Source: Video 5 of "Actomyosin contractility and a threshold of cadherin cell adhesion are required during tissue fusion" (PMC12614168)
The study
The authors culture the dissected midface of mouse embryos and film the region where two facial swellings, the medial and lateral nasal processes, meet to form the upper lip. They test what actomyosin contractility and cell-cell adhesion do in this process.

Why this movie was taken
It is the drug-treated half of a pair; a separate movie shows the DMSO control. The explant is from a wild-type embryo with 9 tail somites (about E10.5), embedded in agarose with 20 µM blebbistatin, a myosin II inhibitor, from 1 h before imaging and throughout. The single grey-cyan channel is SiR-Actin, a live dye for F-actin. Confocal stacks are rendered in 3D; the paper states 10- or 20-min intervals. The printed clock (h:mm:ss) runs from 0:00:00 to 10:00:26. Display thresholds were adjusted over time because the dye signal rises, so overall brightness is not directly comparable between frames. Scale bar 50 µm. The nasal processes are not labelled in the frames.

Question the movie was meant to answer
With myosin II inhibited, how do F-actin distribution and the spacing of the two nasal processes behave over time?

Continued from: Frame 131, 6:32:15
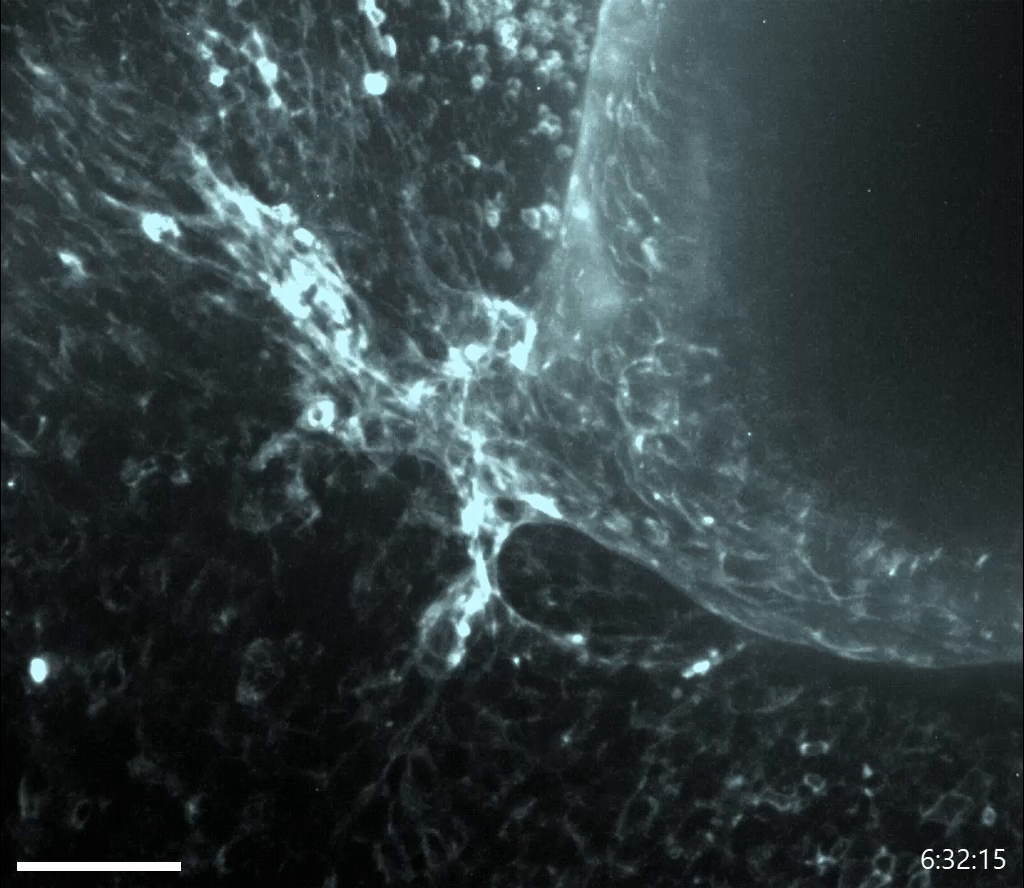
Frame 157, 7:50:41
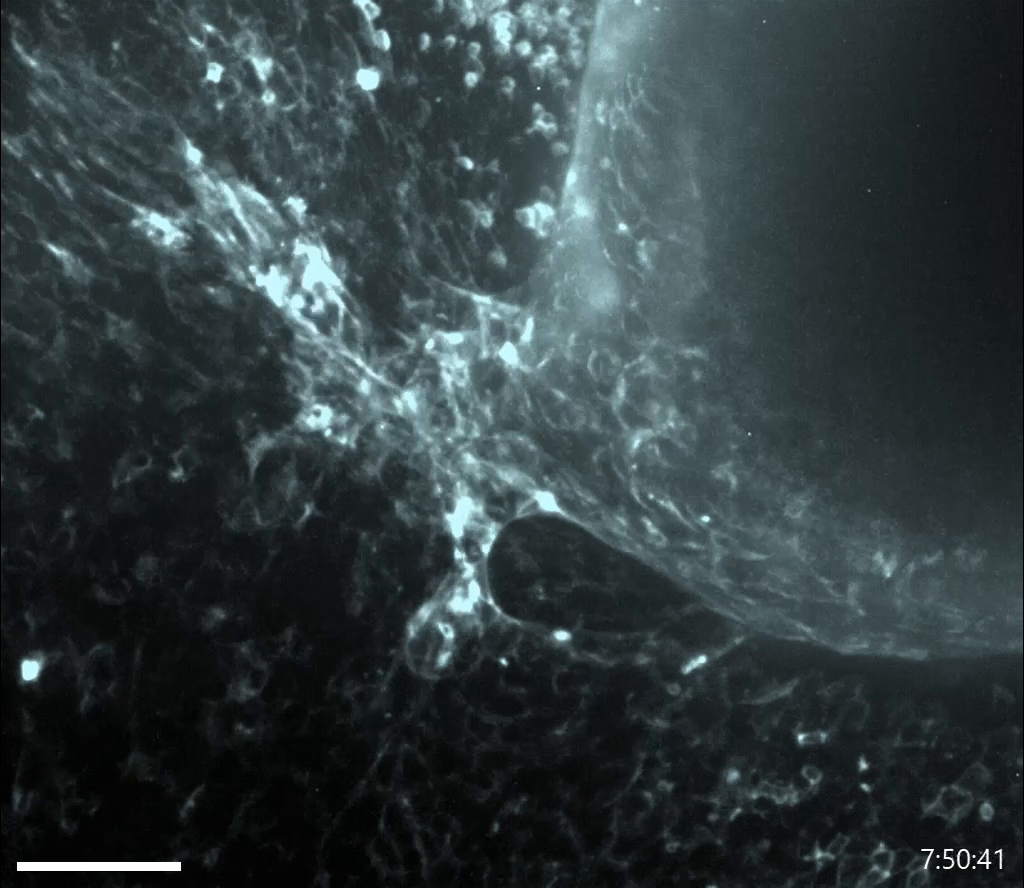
With myosin II inhibited, cells at the contact region keep disassembling dense F-actin patches and building finer links, while the nasal processes still show no measurable approach. The right-hand margin and nearby bodies shift together by about 2 µm, and the gap beside the stalk stays open at about 35 µm.

By 7:11 a straight strand runs from the elongated band into the neck and persists, while the dense patches near the notch give way to thin strands, one reaching into the flanking tissue. The beaded line from neck to stalk base fades over the interval, leaving weaker, diffuse links there. Filament turnover and adhesion remodelling probably redistribute the connections. The straight strand implies some local tension, perhaps from residual myosin or tissue stretch, but any such pull does not close the gap.

At the gap's far end, the broken tail of a bright elongated body on the opposite tissue becomes a continuous thin fibre that appears to reach the right-hand margin by 7:50. If it lies in the same plane, the processes gain a second link without the stalk.

The stalk becomes patchier, yet it holds as its tethered cell resolves into a rounder, actin-rimmed outline. The ring-shaped cell opens into a C by 7:11 and then becomes irregular without visible daughters, making division less likely; remodelling or membrane collapse could explain this.

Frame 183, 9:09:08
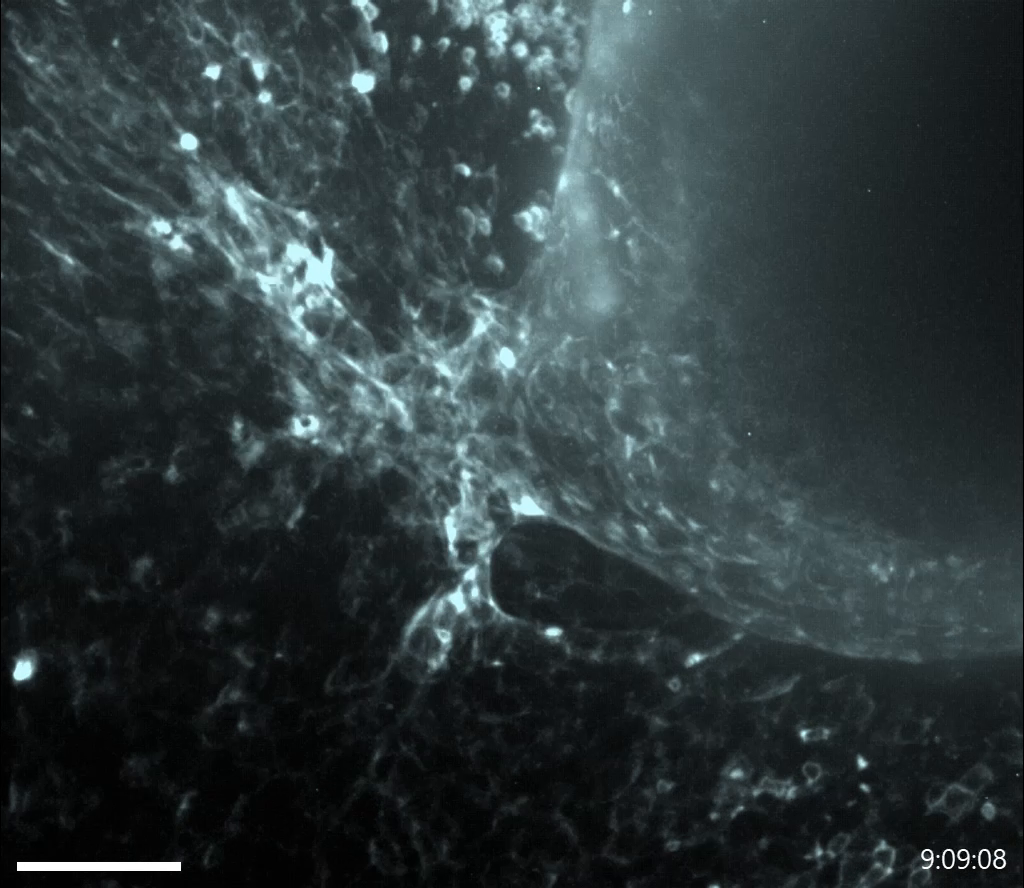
With myosin II inhibited, cells at the contact region turn the dense F-actin accumulations around the notch and neck into a more evenly branched network, while dense patches remain in the elongated band and stalk base, without clear closure of the nasal processes. The gap beside the stalk narrows by at most about 3 µm, similar to the drift and possible tilt.

At the notch, the straight strand along the mesh's upper edge persists until about 8:30, then gives way to a slanting bundle and finer links. The strand from the band into the neck holds and is joined by parallel fibres. Filament turnover and bundling probably continue with little myosin activity, though cells shifting in depth could contribute.

The stalk base opens into small holes bounded by intact strands, while the tethered cell's rounded outline splays into several processes, consistent with spreading or re-adhesion. The ring-shaped cell regains a compact, hollow outline by about 8:11 and keeps it, weakening my suggestion of membrane collapse; no division is visible.

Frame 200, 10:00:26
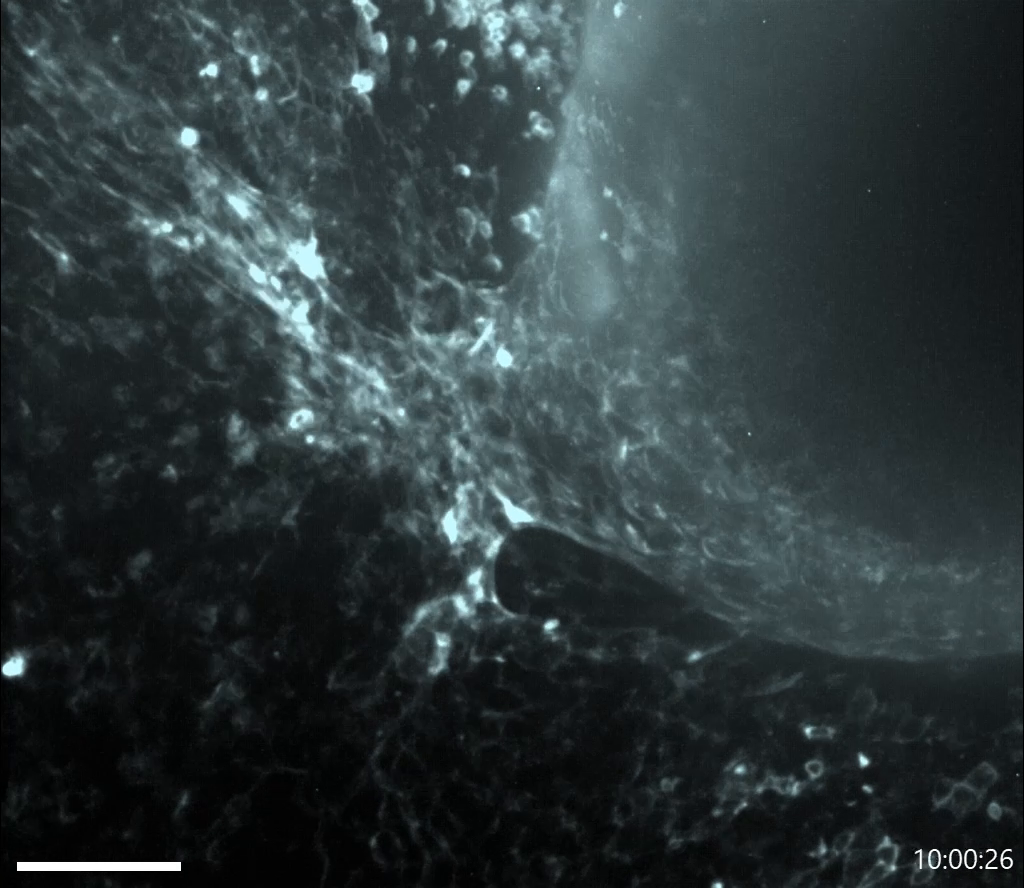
Without normal myosin II activity, cells at the contact region are still reshaping their F-actin at ten hours, and the nasal processes remain apart. Yet the gap beside the stalk narrows by about 4 µm in these last 50 minutes, to roughly 28 µm: the stalk base extends down while the opposite tissue's edge rises. This is the clearest narrowing so far that involves the opposite tissue, and it could be slow approach, cell spreading or tilt.

The straight strand from the elongated band into the neck, present since about 7:11, shortens and breaks into fine pieces by 10:00, so any tension it carried was not lasting. The slanting bundle at the notch shrinks to a short rod beside looped outlines. Within the band, small actin-rich bodies fill spaces around its densest patch, perhaps through cell rounding, blebbing or movement in depth. The stalk base gains a faint mesh across its holes and still holds the dimmer tethered cell; the ring-shaped cell remains undivided.

Actin turnover and attachment thus persist without closure, consistent with a need for myosin II pull, although one explant cannot attribute the failure to blebbistatin.

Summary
Two facial processes meet at an actin-rich contact region, where protrusions and adhesions link them and myosin II could pull on those links. With myosin II inhibited, the links kept being rebuilt for ten hours without full closure. At 0:00 F-actin was concentrated in a narrow band, a mesh and a thin stalk. A hole opened in the neck by 1:30 and was indistinct by 4:01, and one strand of the stalk's forked top detached around 2:06 and seemed to rejoin by 2:43. Long strands formed by about 5:04, then became beaded by 6:32. A fine second link appeared to reach the margin at the gap's far end by 7:50. By 10:00 the band had spread into looser parallel fibres, and the dense mesh into a finer network with local bright patches.

Seen across the whole movie, the "tethered cell" probably lies on opposing tissue, whose cell outlines emerged as dye signal rose, so the stalk is probably a bridge rather than a dangling tether. Distant bodies and the right-hand margin drifted together by roughly 25–30 µm.

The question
Largely answered for this explant. F-actin persists and keeps reorganising, from concentrated cables and mesh (0:00, 1:51) to shifting local patches (4:01, 6:32) and a more dispersed network (10:00). The processes keep some connections but do not close. The gap beside the stalk stays open, though its height falls by about a third: 43–44 µm in the first half hour, 39 at 1:51, 33–34 from 4:01 to 6:32, about 32 at 9:09 and 28 at 10:00. The early loss comes mostly from the bridge's base spreading along the margin; later the opposing tissue's edge also rises, so slow approach is possible, as are tilt or changing depth. Across the notch, tissue on the two sides does not converge.

In the DMSO control, also one explant, patches flanking the notch come roughly 10–25 µm closer between 1:21 and 10:00, the open cleft narrows, and a thick actin cable lines its margin. The difference supports a need for myosin II, but the control starts with its surfaces already more closely apposed. Myosin activity was not measured, and blebbistatin is near its solubility limit at this dose and can be toxic over long incubations (PMC4886532). In mouse palate fusion, epithelial convergence and extrusion likewise need a Rho kinase–actomyosin pathway (PMC4388528).

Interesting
1. Round, actin-rimmed bodies become distinct in the tissue near the upper right-hand margin, faintly from about 3:30, clearly by 4:31 and still present at 10:00. Cells may be rounding, being shed, dying or arresting in division. The emergence is fairly certain, its cause is not; small bright bodies also gather along the control's seam, so rounding or shedding need not be a drug effect. Cleaved caspase-3, phospho-histone H3 and a nuclear dye, in drug and control explants, would separate these.

2. The gap keeps a smooth, concave, actin-lined edge beside the stalk from about 3:01 to 10:00. Residual tension could maintain it, from incomplete inhibition or tissue growth, or it could be passive geometry. Confidence is low. Laser-cut recoil, phospho-myosin staining and a dose series would test this.

3. The bridge persists and its base spreads while its strands and holes are remodelled, suggesting that attachment needs less myosin activity than closure does. Confidence is moderate, since cells moving in depth could mimic loss and regain. Live E-cadherin with membrane labelling, Arp2/3 or formin inhibition, and drug washout would test whether existing bridges can resume closure.

